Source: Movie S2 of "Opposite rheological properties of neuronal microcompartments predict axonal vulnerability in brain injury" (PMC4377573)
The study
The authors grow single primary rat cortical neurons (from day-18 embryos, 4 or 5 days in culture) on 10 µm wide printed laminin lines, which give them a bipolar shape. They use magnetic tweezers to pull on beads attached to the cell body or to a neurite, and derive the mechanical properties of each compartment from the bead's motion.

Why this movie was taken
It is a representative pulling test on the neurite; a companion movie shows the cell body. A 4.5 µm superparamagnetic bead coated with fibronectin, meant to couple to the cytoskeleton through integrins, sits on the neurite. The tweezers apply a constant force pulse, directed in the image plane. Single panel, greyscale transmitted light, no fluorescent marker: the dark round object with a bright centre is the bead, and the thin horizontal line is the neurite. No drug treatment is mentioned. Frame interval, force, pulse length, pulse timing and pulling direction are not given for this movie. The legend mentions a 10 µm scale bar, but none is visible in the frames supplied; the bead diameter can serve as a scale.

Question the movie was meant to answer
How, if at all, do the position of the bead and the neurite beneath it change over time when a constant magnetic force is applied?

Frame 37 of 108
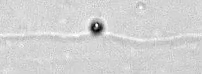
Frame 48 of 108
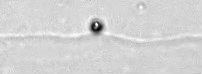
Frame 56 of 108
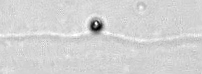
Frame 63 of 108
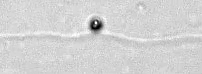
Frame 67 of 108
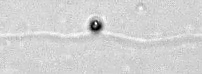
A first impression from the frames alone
The bead appears to move clear of the neurite, requiring a raised hidden shaft or a stretched neck. The bead starts about 0.4 µm off the neurite axis and moves about 3.2 µm farther, yet its radius is only 2.25 µm. By the peak its edge should lie about 1.3 µm beyond the original axis. In close-up, a tapered grey stub spans the gap between bead and neurite, most clearly in frames 43-65. The bead then returns, so it is still attached. Rolling on top of an unmoved shaft cannot explain this geometry. Either the shaft under the bead is lifted by roughly a micrometre or more, or membrane and cortex are drawn out as a neck. A neck would make the bead report cortex and membrane extension rather than shaft bending.

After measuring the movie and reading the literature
Pulled bead lifts the neurite; no neck needed
In one movie of one cell, a bead pulled sideways by a magnet ends up beyond the neurite's resting line, but the neurite bends up with it to about the bead's lower edge, so the grey "stub" can be explained without a stretched neck of membrane.

This rests on one bead in one movie. No labelled shaft, z-stack or matched free bead exists here, so what lies under the bead is inferred.

A fibronectin-coated bead on a neurite is pulled sideways. The first reader saw it end beyond the neurite's resting line with a grey stub in between, and proposed either a lifted hidden shaft or a drawn-out neck of membrane and cortex.

The geometry is real and larger than reported. Fig. S1 and the bead's size both give about 0.41 µm per pixel. The bead moves about 4.1 µm, and its lower edge ends about 2 µm past the resting shaft. Distant neurite and debris hold still during the pulse.

The neurite does not stay behind. Its visible flanks bend up, by 3 px at 15 px away and nearly 4 px close to the bead. Extrapolating them gives a rise of 4.7-5.8 px at the bead. Looking through the bead's lower rim, I found the neurite's own bright-and-dark profile, raised 5.6 px; after correcting for the neurite already present in the reference, 5.9-6.4 px. An unmoved shaft fits far worse than nothing, the same fit above the bead finds nothing, and inserted test shafts are recovered. The shaft reaches about the bead's lower edge, so no gap remains that needs a neck.

Some results cut the other way. The stub lengthens with load, by about 0.8 µm (r = 0.96), and shortens only partly after release. A neck would do this, though so would a shaft band sliding outward relative to the bead. The corrected fits are weaker (R2 0.79-0.85), and the flank extrapolation depends on curve shape. If the hidden shaft rose only as far as its visible flanks, a short dark patch would be left. I put a resolvable neck at about 0.1 and cannot exclude a shorter one.

The paper already draws the shaft following the bead (Fig. S1) and uses bead displacement as neurite deflection (Eq. 5). The nearest other paper opened, PMC3142195, pulls such beads until neurites peel. What is left is a caution for this one cell: the bead travels 9.7 px but the shaft an inferred 4.7-6.4 px, so Eq. 5 would overstate strain two- to fourfold. Rolling, slip or adhesion shear could cause the difference; none was tested, and no other supplied movie shows a neurite pull.

Verdict: a correct geometric remark with an ordinary explanation; the neck is not needed.

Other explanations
1. Drawn membrane/cortex neck (about 0.5 µm or more). For: stub extent grows with load; if the shaft under the bead rises only 3.8 px, as on the visible flank, a dark residual of up to -29 grey levels remains at offsets 6-9 px. Against: that needs the shaft profile to flatten exactly under the bead, and even then the ridge (31.8) lies within about 0.3 µm of the bead's lower edge; a lift of 5.6 px leaves residuals of at most 6 grey levels; the excess persists after release. Likelihood about 0.1. A shorter, unresolved neck cannot be excluded.

2. Rolling on an unmoved shaft. Against: flanks rise; fit at the unmoved position gives R2 -2.4. Likelihood under 0.01. Rolling or sliding in addition to lift is allowed.

3. Bead fringe or defocus alone. For: similar grey remains below the bead late in the movie, and focus changes. Against: up to frame 66 the top of the bead changes little while the bottom gains a neurite-like profile. Likelihood as sole cause about 0.08.

4. Stage drift or compression. Against: distant neurite and debris steady during the pulse. Likelihood under 0.02.

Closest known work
PMC4377573 (source; opened, sections listed above) is the nearest: shaft deflection is drawn and calculated as equal to bead displacement. Left over as new: only a single-cell estimate that the shaft moves about half to two-thirds as far as the bead.
PMC3142195 (opened, passages): FN-coated 4.5 µm beads on rat cortical neurons pulled with magnetic tweezers until neurites peel from the substrate. Same: such beads carry the neurite. Differs: detachment force and injury; no bead-versus-shaft geometry in the passages read.
PMC13342227 (opened, passages): neurites dragged sideways by an AFM tip until they detach. Differs in probe and aim.
PMC7190353 (not opened; abstract opening only): axon stretch mechanics, no bead.
PMC3701085 (not opened; abstract opening only): membrane tethers pulled from brain cells with optical tweezers, the known kind that the neck rival would belong to.

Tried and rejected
Exponential flank extrapolation: 17-24 px, more than the bead moved. Gaussian flank fit as a time course: unstable and sometimes above bead displacement, so used only as a peak estimate beside the linear fit. First profile fit ignored the resting neurite in the reference; corrected, giving 5.9-6.4 px and lower R2. My earlier statement that the stub is not load-specific: withdrawn, its extent tracks load. Flank-versus-bead regression: overall slope 0.28-0.31 but r only 0.2-0.5 late in the pulse, so no decoupling claimed. S7 as free-bead control: optics and scale too different. S1: the soma bead moves about 13 px (6.6 µm) and the outline is drawn out, but this cannot test a neurite stub. Searches on bead rolling, tethers and axon bending gave nothing closer.

